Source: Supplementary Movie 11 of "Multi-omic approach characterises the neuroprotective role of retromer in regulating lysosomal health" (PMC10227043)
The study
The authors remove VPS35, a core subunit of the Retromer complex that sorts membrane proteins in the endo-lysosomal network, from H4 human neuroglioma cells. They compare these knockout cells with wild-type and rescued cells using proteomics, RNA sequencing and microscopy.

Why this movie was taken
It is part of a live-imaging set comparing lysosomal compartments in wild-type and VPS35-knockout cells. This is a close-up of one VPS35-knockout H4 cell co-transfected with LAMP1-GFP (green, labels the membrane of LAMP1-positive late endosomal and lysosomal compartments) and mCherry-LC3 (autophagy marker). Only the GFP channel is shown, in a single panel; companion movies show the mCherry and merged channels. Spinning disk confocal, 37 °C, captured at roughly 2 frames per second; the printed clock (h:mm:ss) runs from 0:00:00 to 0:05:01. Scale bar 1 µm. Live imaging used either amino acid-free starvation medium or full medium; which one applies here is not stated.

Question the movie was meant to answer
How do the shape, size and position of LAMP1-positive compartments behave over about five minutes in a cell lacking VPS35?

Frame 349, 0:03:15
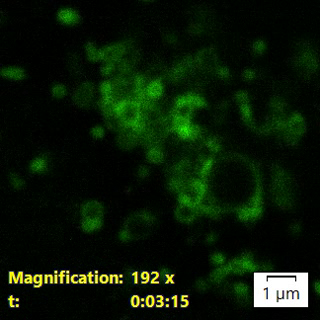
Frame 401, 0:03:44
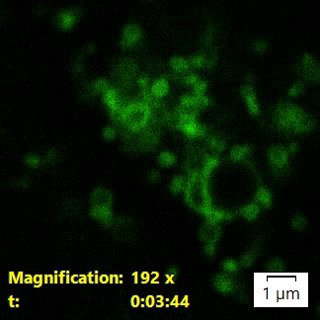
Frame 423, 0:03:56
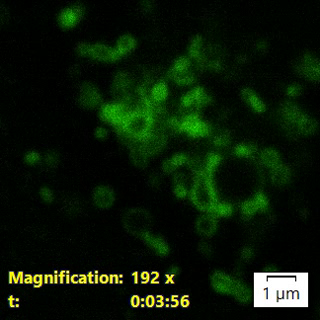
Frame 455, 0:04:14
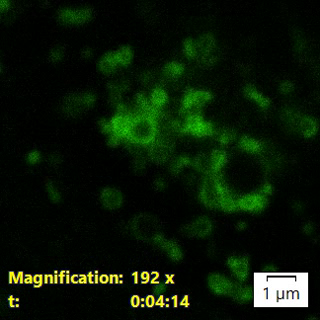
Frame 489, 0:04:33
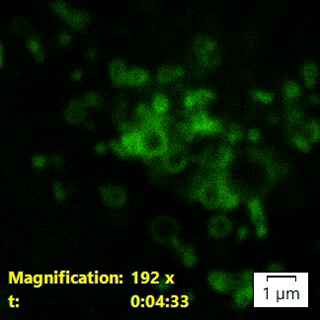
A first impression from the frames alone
A docked lysosome flattens and spreads over the vacuole as two nearly parallel arcs. From 3:35 the neighbouring ring narrows to a lens. By 4:00-4:14 it appears as two concentric LAMP1 arcs following the vacuole's curvature over roughly 1-1.5 µm, and it had reopened partly at 3:56. This looks like adhesion wetting, in which a growing tether zone flattens the softer organelle. Docked yeast vacuoles flatten in a similar way, with the fusion machinery gathered at the contact edge. An alternative is a lysosome starting to wrap the vacuole. The notes call it flattening but do not consider a measurable adhesion zone.

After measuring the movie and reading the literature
A lysosome lies lengthwise along a large vacuole
In one cell lacking VPS35, one small lysosome-like body beside one large autophagy-marked vacuole appears twice as a lens lying along it (about 1.2 by 0.6 µm), but the measurements show neither thinning nor a contact that keeps spreading, and the cause was not tested.

The evidence is one lysosome-like body beside one vacuole in one cell, with two lens-shaped episodes. No z-stack, tether marker or neighbour-force test was available or run, so the cause is untested.

What is seen: left of the largest vacuole, a LAMP1 body forms two arcs that follow the vacuole's outline. In frames 373-448 it measures about 1.17 by 0.60 µm, its long axis about 11° from the tangent. It has LC3 signal between the arcs, and its inner LAMP1 peak lies 0.10-0.21 µm outside the vacuole's fitted LC3 circle, while the two colours agree within half a pixel over most of the free side. I infer that the arcs are mainly the near and far walls of one neighbour. Inner-arc brightness roughly equals the outer wall plus the faint vacuole ring, compatible with two unresolved membranes, though the reference ring is contaminated by other bodies.

What counts against the proposal: the body does not thin. Its short axis is about 0.6 µm in lens and rounder frames alike; only its length varies. Arc separation and two-arc length show no trend (rho -0.08 and -0.16). A similar lens was present at frames 270-301, so nothing begins at 385, and the reopening at 3:56 is not distinct. Growing adhesion wetting is therefore not supported. Static adhesion is possible but untested.

What counts against my own reading: the vacuole's LC3 ring is not separately resolved at the contact in most frames from 385, so a bud or connection remains possible. Segmented area varies and the ring radius falls after about frame 421, so focus or tilt may contribute. A free ring's aspect ratio overlaps the lens's. Tracking failed between 356 and 383, so the body's identity across episodes is by eye.

Repeats: none in five movies opened. Movies 10 and 12 are the same recording, movie 7 apparently the same cell, and movies 4 and 5 one wild-type view without a comparable pair.

Source paper: Fig. 7d pictures this vacuole and neighbour just before the flagged window, marked 'abortive carrier', within a tubulation-defect argument. The lens is not discussed in the passages found. Supplement text was searched; the Supplementary Fig. 10 image and the EM images were not viewed.

Closest known: HOPS-dependent flattened docking between MVBs and swollen endolysosomes in human cells (PMC8186482), and extended boundaries between docked yeast vacuoles (PMC6299085). What remains new is one live example, of low interest.

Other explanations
Shares are exclusive and sum to 100% with the 45% above.
1. Squeezing or pulling by neighbours, ~20%. For: bodies press on the left at 416-431 and line the lower edge ~370-460; the lens shortens as those rearrange at 452-461. Against: nothing measured; no correlation test run.
2. Bud, tubule or connected compartment of the vacuole (the paper's 'abortive carrier' reading), ~15%. For: LC3 ring not resolved at the contact. Against: strong LAMP1 difference between the two compartments.
3. Tilt, focus or projection, ~12%. For: area not conserved; LC3-ring radius 24.5-26.5 px to about frame 421, then 22.5-24 at 451-511. Against: tangent alignment in both episodes.
4. Growing adhesion or wetting zone, as proposed, ~5%. Against: no trend in separation or two-arc length, no thinning, earlier identical lens. A static adhesion patch falls under the committed reading and is untested.
5. Wrapping of the vacuole, ~3%. Coverage does not advance; other green lining belongs to separate bodies.

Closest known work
Nearest: PMC8186482 (opened). In CHMP6-depleted HeLa cells, EM shows MVBs tethered to swollen endolysosomes, often at closely apposed flattened membranes, with ~22-25 nm tethers, dependent on VPS18. Same: close docking on a swollen late endocytic organelle in human cells. Different: EM-resolved tethers, CHMP6 loss, no LC3 ring, no comparable live shape record in the passages read.
PMC6299085 (opened): docked yeast vacuoles with an extended boundary and measured inclusion or exclusion of GFP proteins. Different: yeast, homotypic, fusion followed.
PMC12143387 (opened by keyword; abstract): HOPS-dependent autophagosome-lysosome clusters after Syx17 loss in Drosophila; no shape analysis seen.
PMC4929563 (opened): no useful boundary-shape passage. PMC11508585: abstract only.
LEFT AS NEW: only one live example beside an LC3-ringed vacuole in a VPS35-null cell.

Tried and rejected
LAMP1 circle tracking was replaced by LC3-ring tracking. Watershed tracking failed at ~356-383, so that stretch and the body's identity across it are by eye. The free-ring control was unstable and does not separate the lens from a free lysosome. Tests for growth of contact and for thinning came out negative. LAMP1 enrichment at the contact: none beyond a two-membrane sum, with the caveats stated. LAMP1 mixing: inconclusive. Contact angle: not fitted. Withdrawn from the first draft: that the LC3 ring is closed at the contact, that the body is flattened or moulded, that the two episodes are certainly the same body, and an overlapping 70% probability.

